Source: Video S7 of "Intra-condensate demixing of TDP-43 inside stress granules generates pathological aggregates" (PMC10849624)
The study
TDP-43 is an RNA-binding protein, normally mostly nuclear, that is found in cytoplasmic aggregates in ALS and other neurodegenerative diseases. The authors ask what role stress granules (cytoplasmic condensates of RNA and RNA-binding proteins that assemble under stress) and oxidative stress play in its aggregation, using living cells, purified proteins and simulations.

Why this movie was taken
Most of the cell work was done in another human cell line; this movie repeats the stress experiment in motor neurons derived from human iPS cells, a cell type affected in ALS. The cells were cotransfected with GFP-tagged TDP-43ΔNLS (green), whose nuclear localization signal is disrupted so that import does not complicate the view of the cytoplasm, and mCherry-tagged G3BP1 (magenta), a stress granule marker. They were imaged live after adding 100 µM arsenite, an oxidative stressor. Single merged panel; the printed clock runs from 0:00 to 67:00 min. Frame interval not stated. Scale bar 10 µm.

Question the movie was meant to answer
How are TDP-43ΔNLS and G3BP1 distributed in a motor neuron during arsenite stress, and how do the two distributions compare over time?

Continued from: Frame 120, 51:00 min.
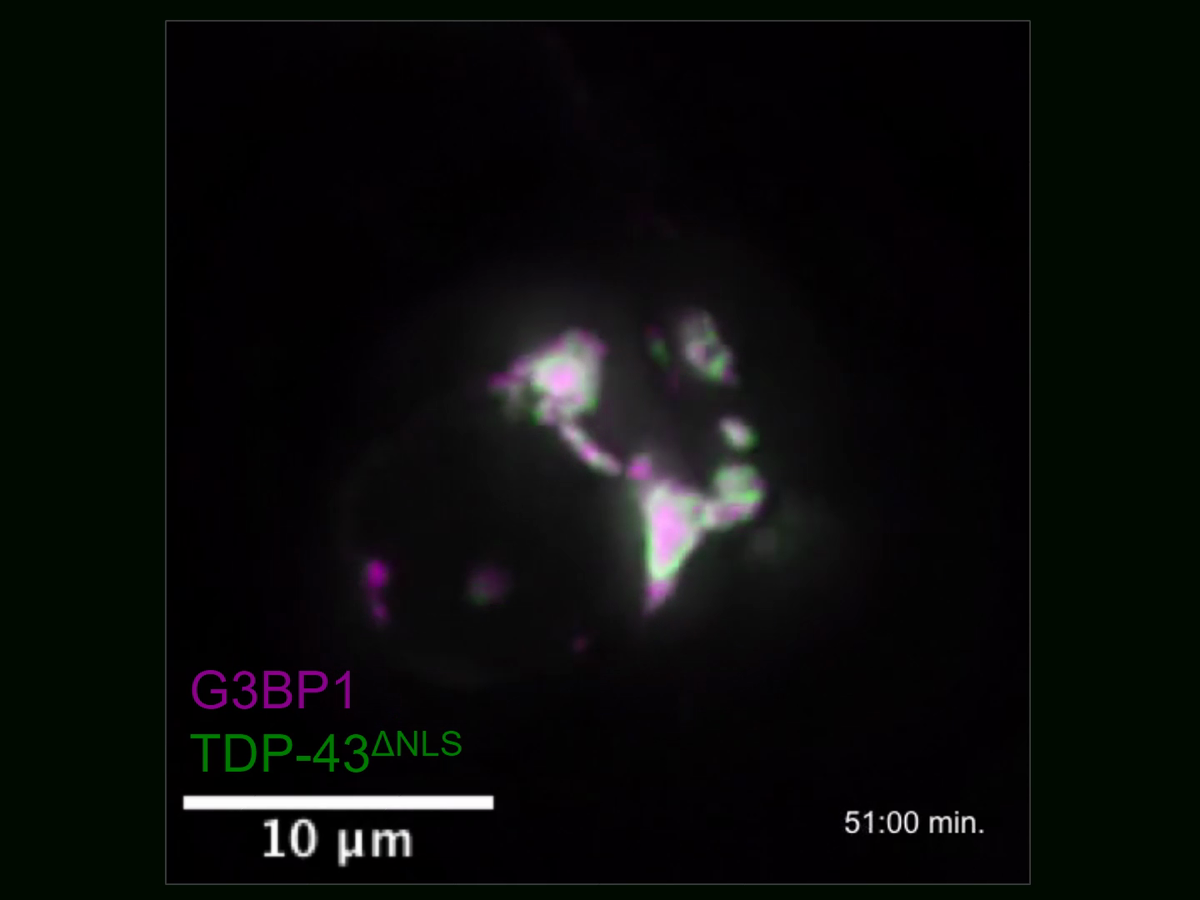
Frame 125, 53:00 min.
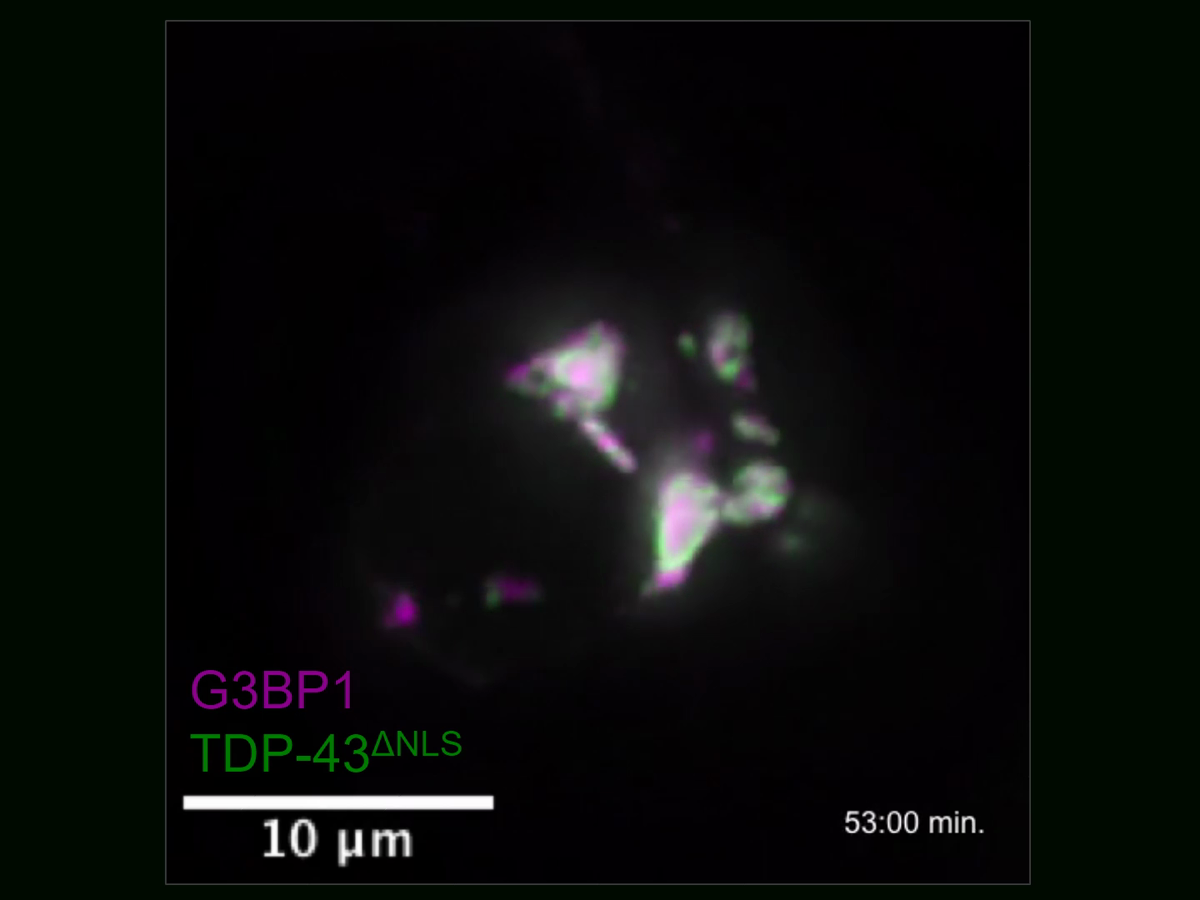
The neuron's condensates are loosening their thin contacts while the bulky bodies keep their mixed contents. The cell shifts after 51 min, and by 52 min the perinuclear thread has parted from the three-armed body. It straightens into a rod still joined to the cap, leaving a gap of about 1 µm by 53 min. The G3BP1-rich dot leaves that gap and a dim one appears nearby, so it was probably a passing granule, not a bridge. The cap's spur, which I called docked, nearly detaches at 52 min before rejoining, so its link is also weak. The far-margin cluster becomes more compact, by folding, flow or rotation.

The three-armed body keeps its G3BP1-rich core, TDP-43ΔNLS-richer edges and G3BP1-rich tail. The granule over the nucleus sharpens again into a small TDP-43ΔNLS-rich end beside a larger G3BP1-rich part at 52 and 53 min, much as it looked around 42 min. A recurring pattern is hard to blame on movement between exposures, so partial demixing or two touching granules is more likely.

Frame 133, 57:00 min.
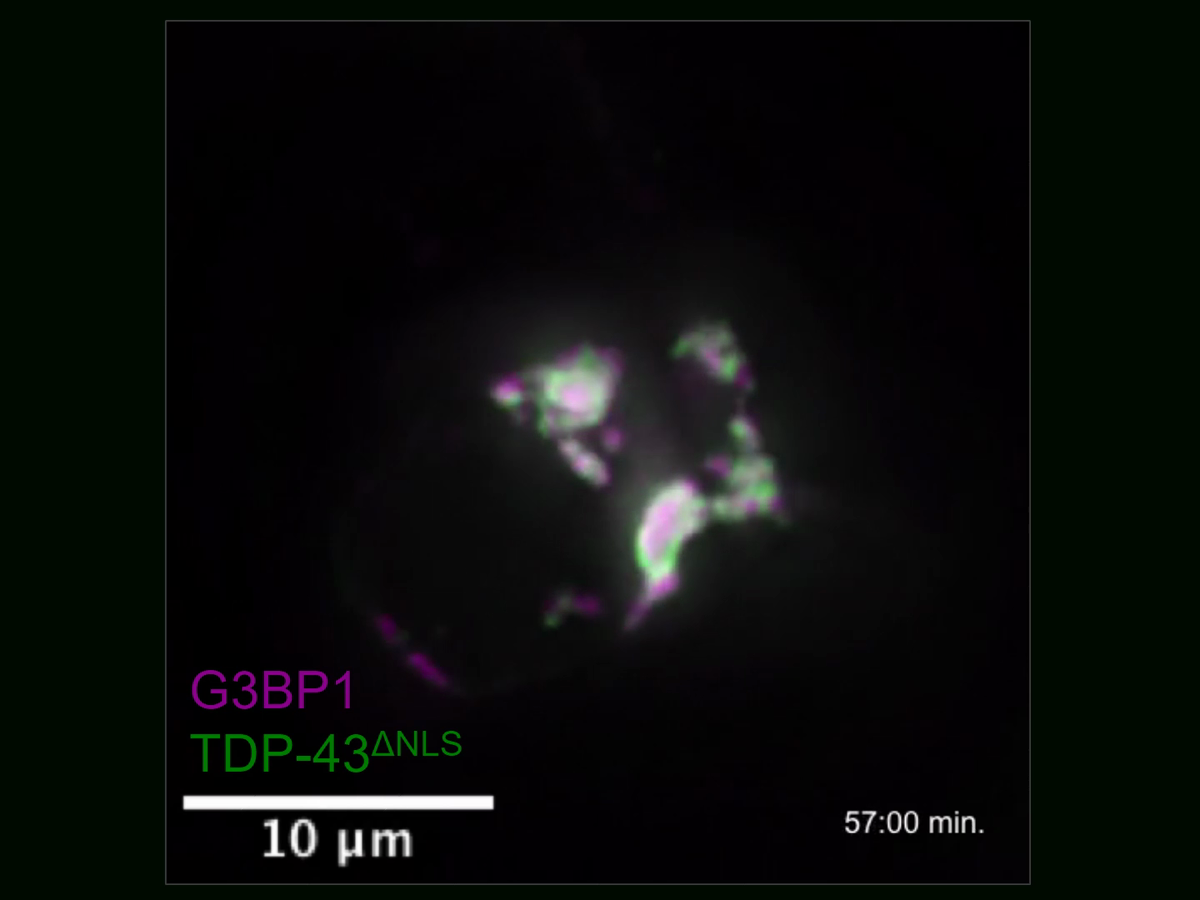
The neuron's smaller condensates are being drawn into chains and streaks around the nucleus, while the bulky ones keep their internal pattern. The three-armed body curves into a bean shape, and its G3BP1-rich tail lengthens by about 1 µm at 56-57 min as a small spot beyond the tip becomes continuous with it. At the opposite border, a G3BP1-rich punctum gives way to two by 54 min, which lie as thin streaks along the edge by 57 min. Movement in narrow cytoplasm probably stretches and aligns these pieces, though tilt or new focus could also do so. The rod parts from the cap by 57 min, another failed weak link, while the small granule between the neurite-base and far-margin bodies moves up against the latter.

The granule over the nucleus keeps distinct TDP-43ΔNLS-rich and G3BP1-rich ends through 57 min, making a one-frame mismatch unlikely; demixing or two touching granules remain possible. The far-margin body also becomes patchier, with TDP-43ΔNLS-rich spots, but these shift each minute.

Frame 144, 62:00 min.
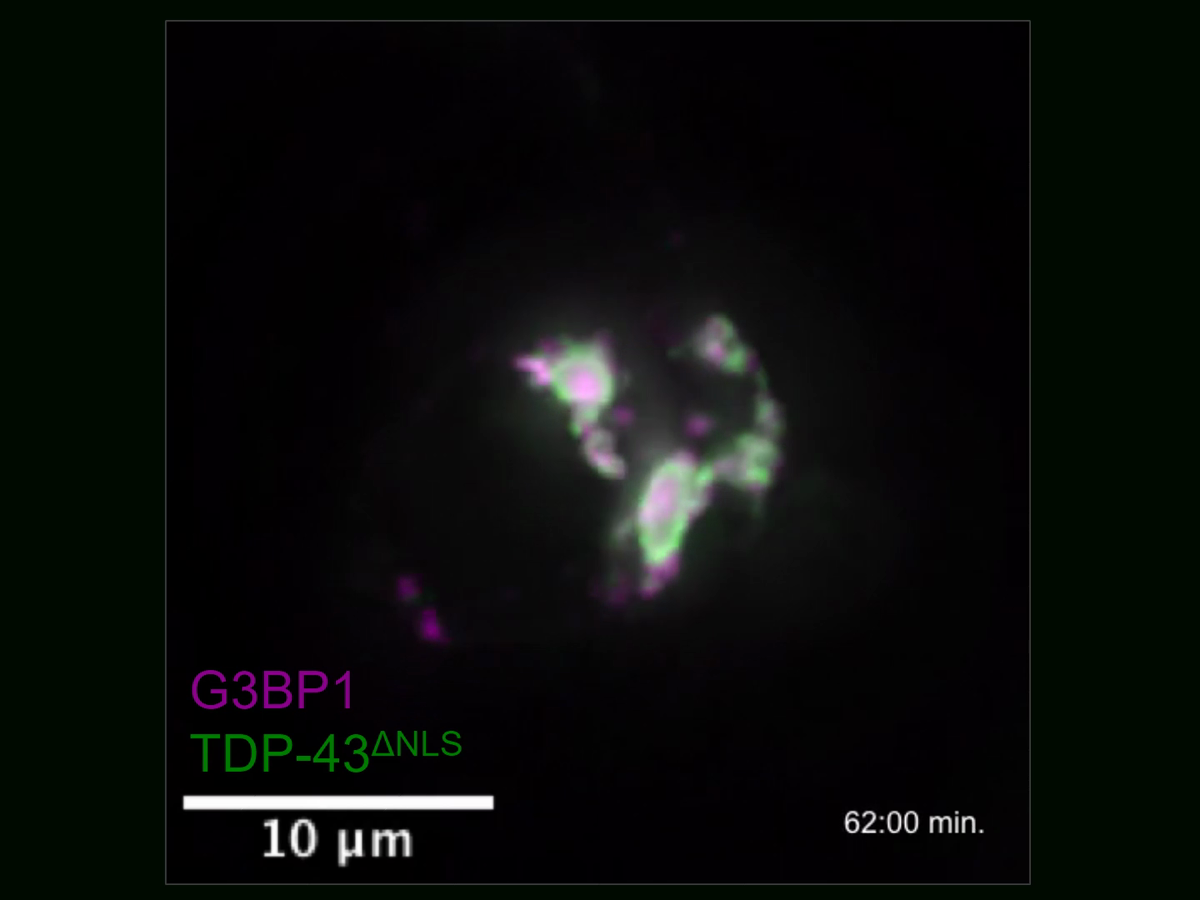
The neuron's two largest condensates now both show a core-and-rim arrangement. TDP-43ΔNLS-richer material surrounds most of the G3BP1-rich core of the three-armed body by 60-62 min, where TDP-43ΔNLS is 10-15% lower in the core than in the rim, and the cap develops a rounder core with a similar but shallower rim by 62 min. A TDP-43ΔNLS dip on all sides of a G3BP1-rich core favours partial demixing within stress granules over blur or channel offset, perhaps as TDP-43ΔNLS self-association outcompetes its mixing with G3BP1 and RNA. In HeLa cells, arsenite triggers such demixing of TDP-43 inside stress granules [PMC13738541]. Both proteins still occupy core and rim.

The granule over the nucleus, by contrast, comes apart at 59 min. Its TDP-43ΔNLS-rich piece travels to the side of the three-armed body by 62 min, while the G3BP1-rich piece stays near the tail and dims. It was therefore probably two touching granules, weakening it as evidence for demixing, although a demixed granule could have split.

The rod touches the cap at 58 min, parts again by 60 min and rejoins by 62 min, and the stretched tail shortens again, so thin links remain reversible.

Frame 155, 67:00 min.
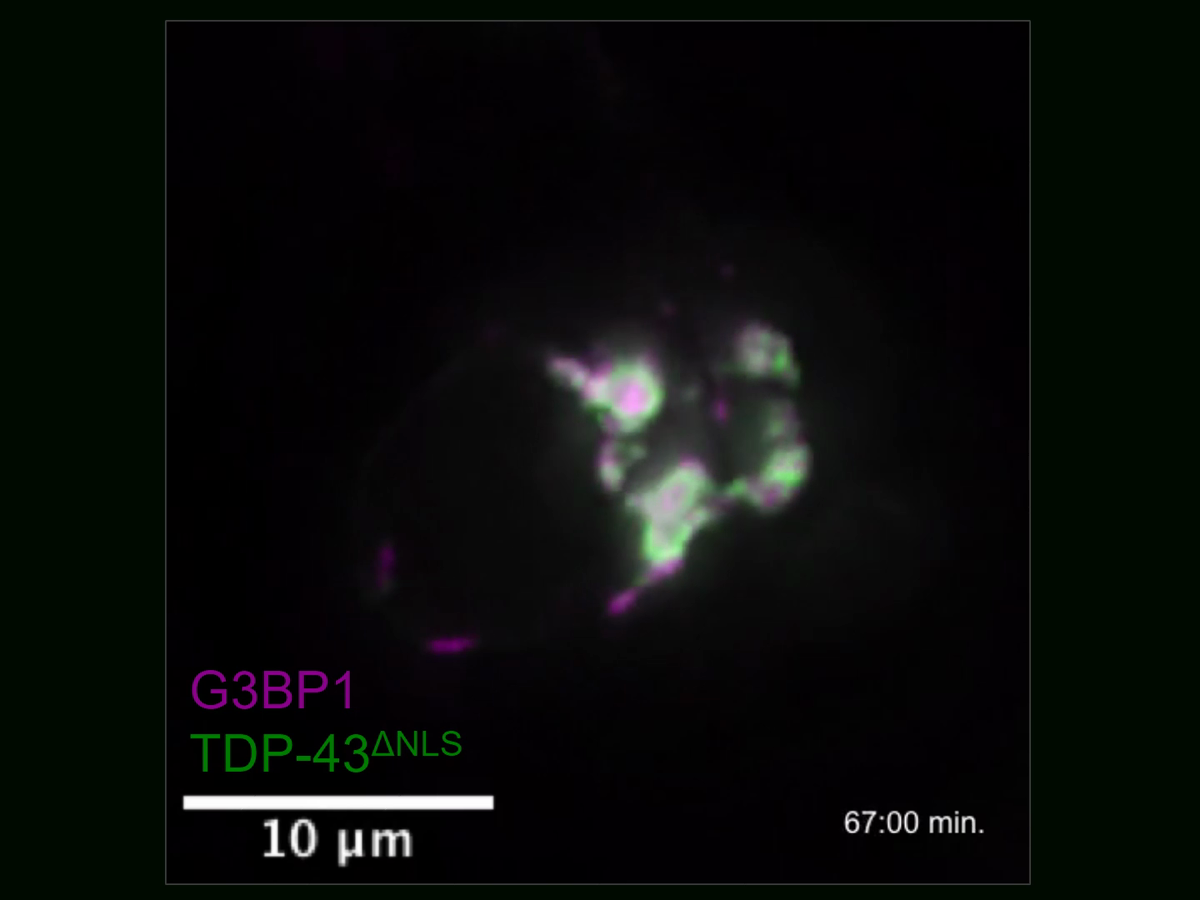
The neuron ends the movie with its stress granules still assembled and unevenly mixed. The cap's round G3BP1-rich core keeps its TDP-43ΔNLS-richer rim from 62 to 67 min while the body moves: from 63 min G3BP1 is about a third higher in the core than at the rim, while TDP-43ΔNLS is about a tenth lower. That is a real core-and-rim organisation, most probably partial demixing, although both proteins remain in both parts. The three-armed body keeps its TDP-43ΔNLS rim through 65 min; by 66-67 min it is lobed, the central dip has become shallower and TDP-43ΔNLS is richer toward the tail end, so its rim is remodelling or the body has tilted.

That body's G3BP1-rich tail draws into a strand by 63 min and persists, ending in a bead. With the G3BP1-rich streaks lying along the opposite nuclear border, this suggests moulding or stretching in thin cytoplasm. The far-margin cluster compacts as its beaded link to the neurite-base body breaks by 65 min.

Overall, TDP-43ΔNLS joined the G3BP1 granules early and largely stayed, with growing local differences; nothing here tests whether it became solid.

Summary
Arsenite probably stalls translation in this motor neuron, and the released mRNA brings G3BP1 together into stress granules. At 0:00 G3BP1 and TDP-43ΔNLS are spread through the cytoplasm, overlapping imperfectly. Few changes are evident until about 10 min; by 12 min many small puncta appear, most carrying both proteins, so TDP-43ΔNLS probably joins early through shared RNA. By 19-28 min fewer, larger bodies have replaced them and the haze between them, which starts to fall only after about 14 min, has thinned, consistent with recruitment plus fusion. From then on the neuron mostly rearranges existing condensates. A three-armed body joins at 33 min and lasts, whereas thin bridges repeatedly part and rejoin as the cell shifts. The bodies stay angular between the nucleus and a second rounded region, probably because they are confined, relax slowly, or both. Uneven composition grows: TDP-43ΔNLS becomes lower in the core of the cap from about 30 min and of the three-armed body from 40 min, while G3BP1 stays high there. At 67 min the granules have not dissolved.

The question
The movie answers this largely, for one neuron. Both proteins go from dispersed (0:00) to shared condensates (28:00), and TDP-43ΔNLS remains in all the large G3BP1 bodies through 67:00. Their match then loosens: the pixel correlation within granules is about 0.95 at 20:00 and 0.85 from 51:00, and no shift of one channel restores it. At 51:00 the three-armed body, and at 67:00 the cap, have a G3BP1-rich core with a TDP-43ΔNLS-richer rim, TDP-43ΔNLS being roughly a tenth lower in the core. Channel offset or blur would not hollow one protein's profile while the other peaks, so partial demixing inside stress granules is the best reading. It is modest: in the study's HeLa cells with medium TDP-43ΔNLS levels the core falls to about 60-75% of the rim, whereas low-expressing cells show almost no dip. The whole neuron, haze included, also drifts toward relatively more TDP-43ΔNLS signal, perhaps because mCherry fades, so only local contrasts count. One neuron without an unstressed control cannot show how general this is, and nothing here tests whether TDP-43ΔNLS became solid.

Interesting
First, TDP-43ΔNLS enriches around the G3BP1-rich core in the two largest bodies, rather than only in small internal spots. This could mean a lower-energy outer phase or exchange at the surface. Confidence is fairly high for the rim and low for the cause. Separate-channel 3D imaging with swapped tags, plus photobleaching of core and rim, would test it.

Second, small structures at the nuclear border, seen from about 42:00 and clearest at 51:00 and 67:00, contain G3BP1 with almost no TDP-43ΔNLS. Low brightness does not explain this, because equally G3BP1-bright material elsewhere carries plenty, and streaks at this same border contained both proteins at 21:00-27:00. They could be granules with different RNA, or ones that lost TDP-43ΔNLS. I am confident of the difference, not its cause. Ratio measurements and RNA FISH would help.

Third, the condensates stay concave and angular around a rounded, granule-poor cytoplasmic region, which may be an organelle cluster that they wet or that confines them. Confidence is moderate for moulding and low for the identity of that region. Organelle markers, cytoskeletal perturbation and photobleaching would separate confinement from stiffness.

